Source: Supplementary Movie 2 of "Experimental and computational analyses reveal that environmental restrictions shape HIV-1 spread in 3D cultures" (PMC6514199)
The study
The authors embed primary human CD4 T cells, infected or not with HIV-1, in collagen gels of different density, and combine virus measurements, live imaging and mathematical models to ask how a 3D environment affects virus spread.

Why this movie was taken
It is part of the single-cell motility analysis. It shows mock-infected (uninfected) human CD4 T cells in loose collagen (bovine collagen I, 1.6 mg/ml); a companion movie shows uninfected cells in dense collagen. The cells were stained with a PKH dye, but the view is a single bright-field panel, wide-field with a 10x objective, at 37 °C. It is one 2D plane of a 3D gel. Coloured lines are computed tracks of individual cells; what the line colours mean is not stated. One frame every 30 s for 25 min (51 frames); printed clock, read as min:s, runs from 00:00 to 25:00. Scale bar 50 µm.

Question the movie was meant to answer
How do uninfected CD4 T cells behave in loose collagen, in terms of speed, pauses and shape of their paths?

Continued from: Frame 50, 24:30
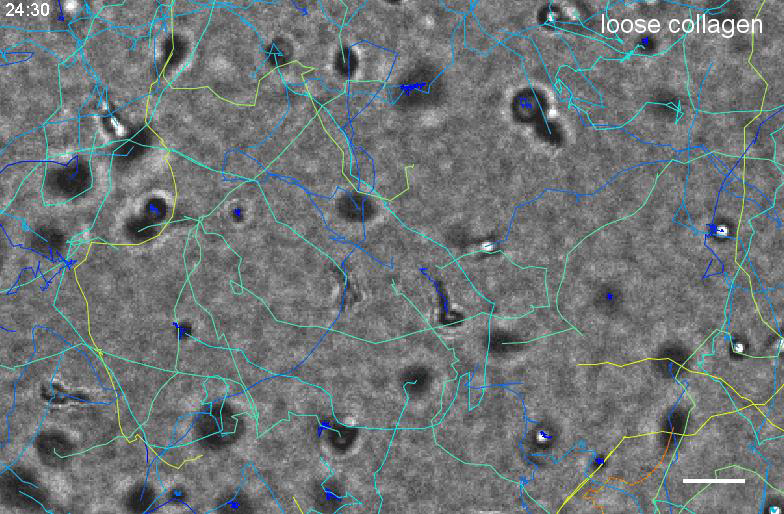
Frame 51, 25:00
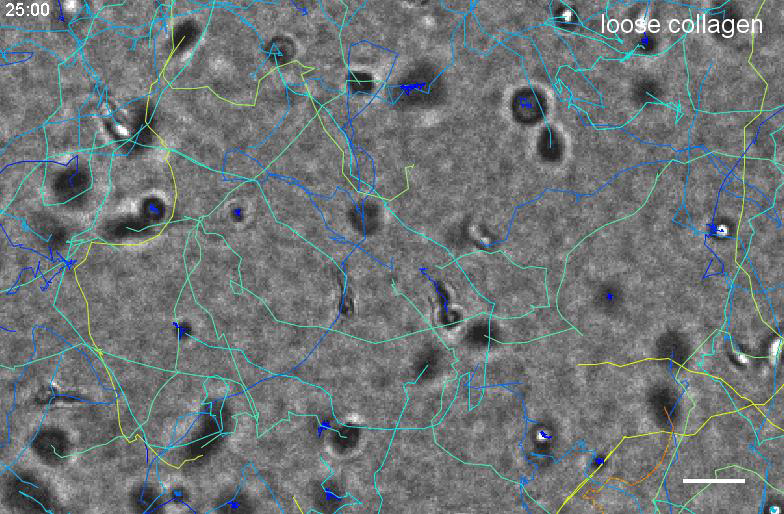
The uninfected T cells end the movie still switching between running, turning and pausing. Near the top, the mover is now clear of the large round cell, about 12 µm further on and shorter, while the round cell has not shifted, so there was no lasting adhesion. At the left, another mover draws about 17 µm away from its round neighbour and stretches out. In the close-up, the leftward runner gains about 18 µm even as it shortens, and a cell to its lower left turns and lengthens, probably behind a new front. The central cell stays bent almost on the spot.

Over 25 minutes, loose collagen let many cells make long, meandering paths of fairly straight runs broken by sharp turns and often reversible pauses, with no obvious shared direction, while a few cells left only tight knots. That contrast within one gel points to differences in cell state, though local collagen may contribute. Absolute speeds remain uncertain, and the effects of density or infection need the companion movies.

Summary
Uninfected CD4 T cells in loose collagen behaved as a mixed, individually switching population. In other 3D work, T cells crawl by pushing an actin-rich front into pores while myosin II contracts the rear; the tapered, reshaping bodies here fit that, though neither protein was visualised. By 02:00 many cells were crawling while round neighbours stayed put. From 03:30 onward, cells repeatedly stretched and ran, then shortened, stalled and set off again.

Stalls were often reversible. The lower-left runner stalled from about 08:30 to 12:00 and resumed along its earlier heading; another runner collapsed at 16:00 and left on a new heading by 20:30. A former long-distance runner stayed round in one place from 06:30 to 22:00, then moved off. The central cell stayed round until about 09:30, advanced roughly 40 µm in slow steps, mostly by 17:30, then stretched and retracted almost on the spot.

Most encounters that could be followed ended in separation, so lasting adhesion was not evident. One left a trace: a small stationary body was displaced about 7 µm as a cell passed it (14:00–16:30). Other bodies stayed fixed, so the gel was not drifting and the runs are cell movement.

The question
The movie answers this partly. Path shape is clearest: by 15:30 and 25:00, many cells have left long, meandering tracks of fairly straight runs, sharp turns and occasional reversals, with no shared direction, while a few have left tight knots. Pauses last from about half a minute to about 15 minutes (06:30–22:00), and some cells never leave their place. Many runs measure roughly 15–40 µm/min by the printed bar, with faster bursts. Averaged over all trackable bodies, pauses included, speed is roughly 8–14 µm/min, depending on how they are detected and linked. An earlier study of CD4 T cells in collagen found about 7 µm/min on average and peaks near 20 (PMC2276041), so the average is moderately higher but the peaks are about double, and absolute speed stays insecure. Movement in depth, 30 s sampling and possible identity swaps limit the tracks. In the companion dense-collagen movie the same rough average is about 7–8.5 µm/min, with fewer fast steps, fitting easier passage in loose collagen, but this compares only one field each.

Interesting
1. The central cell first advances by stretching and drawing up its rear (10:30–17:30), then stretches and retracts with little travel (17:30–25:00). Protrusion may have become uncoupled from traction, or the cell may be trapped or tilting. I am fairly sure of the changes, unsure of the cause. Imaging F-actin, myosin and collagen in 3D would separate these.

2. Long-stalled cells restart, on the old heading (12:30) or a new one (20:30), and once after about 15 minutes (22:30), so a short recording could misclassify paused migrators as non-motile. That last restart follows an encounter with a thin cell, perhaps by chance. I am confident of restarts, but not that motile and resting states share one cycle. Hours-long 3D tracking with viability and activation markers could test whether round cells are dead, resting or paused.

3. Some cells cross or follow parts of earlier paths (12:00, 15:30), which could mean shared easy gaps or remodelled collagen; the displaced small body shows that a passing cell can at least disturb what lies beside it. Confidence in shared paths is low: paths cross by chance in projection, and depth is unresolved. Reflection imaging of fibrils with 3D tracks, before and after passage and compared against randomised paths, would test it.

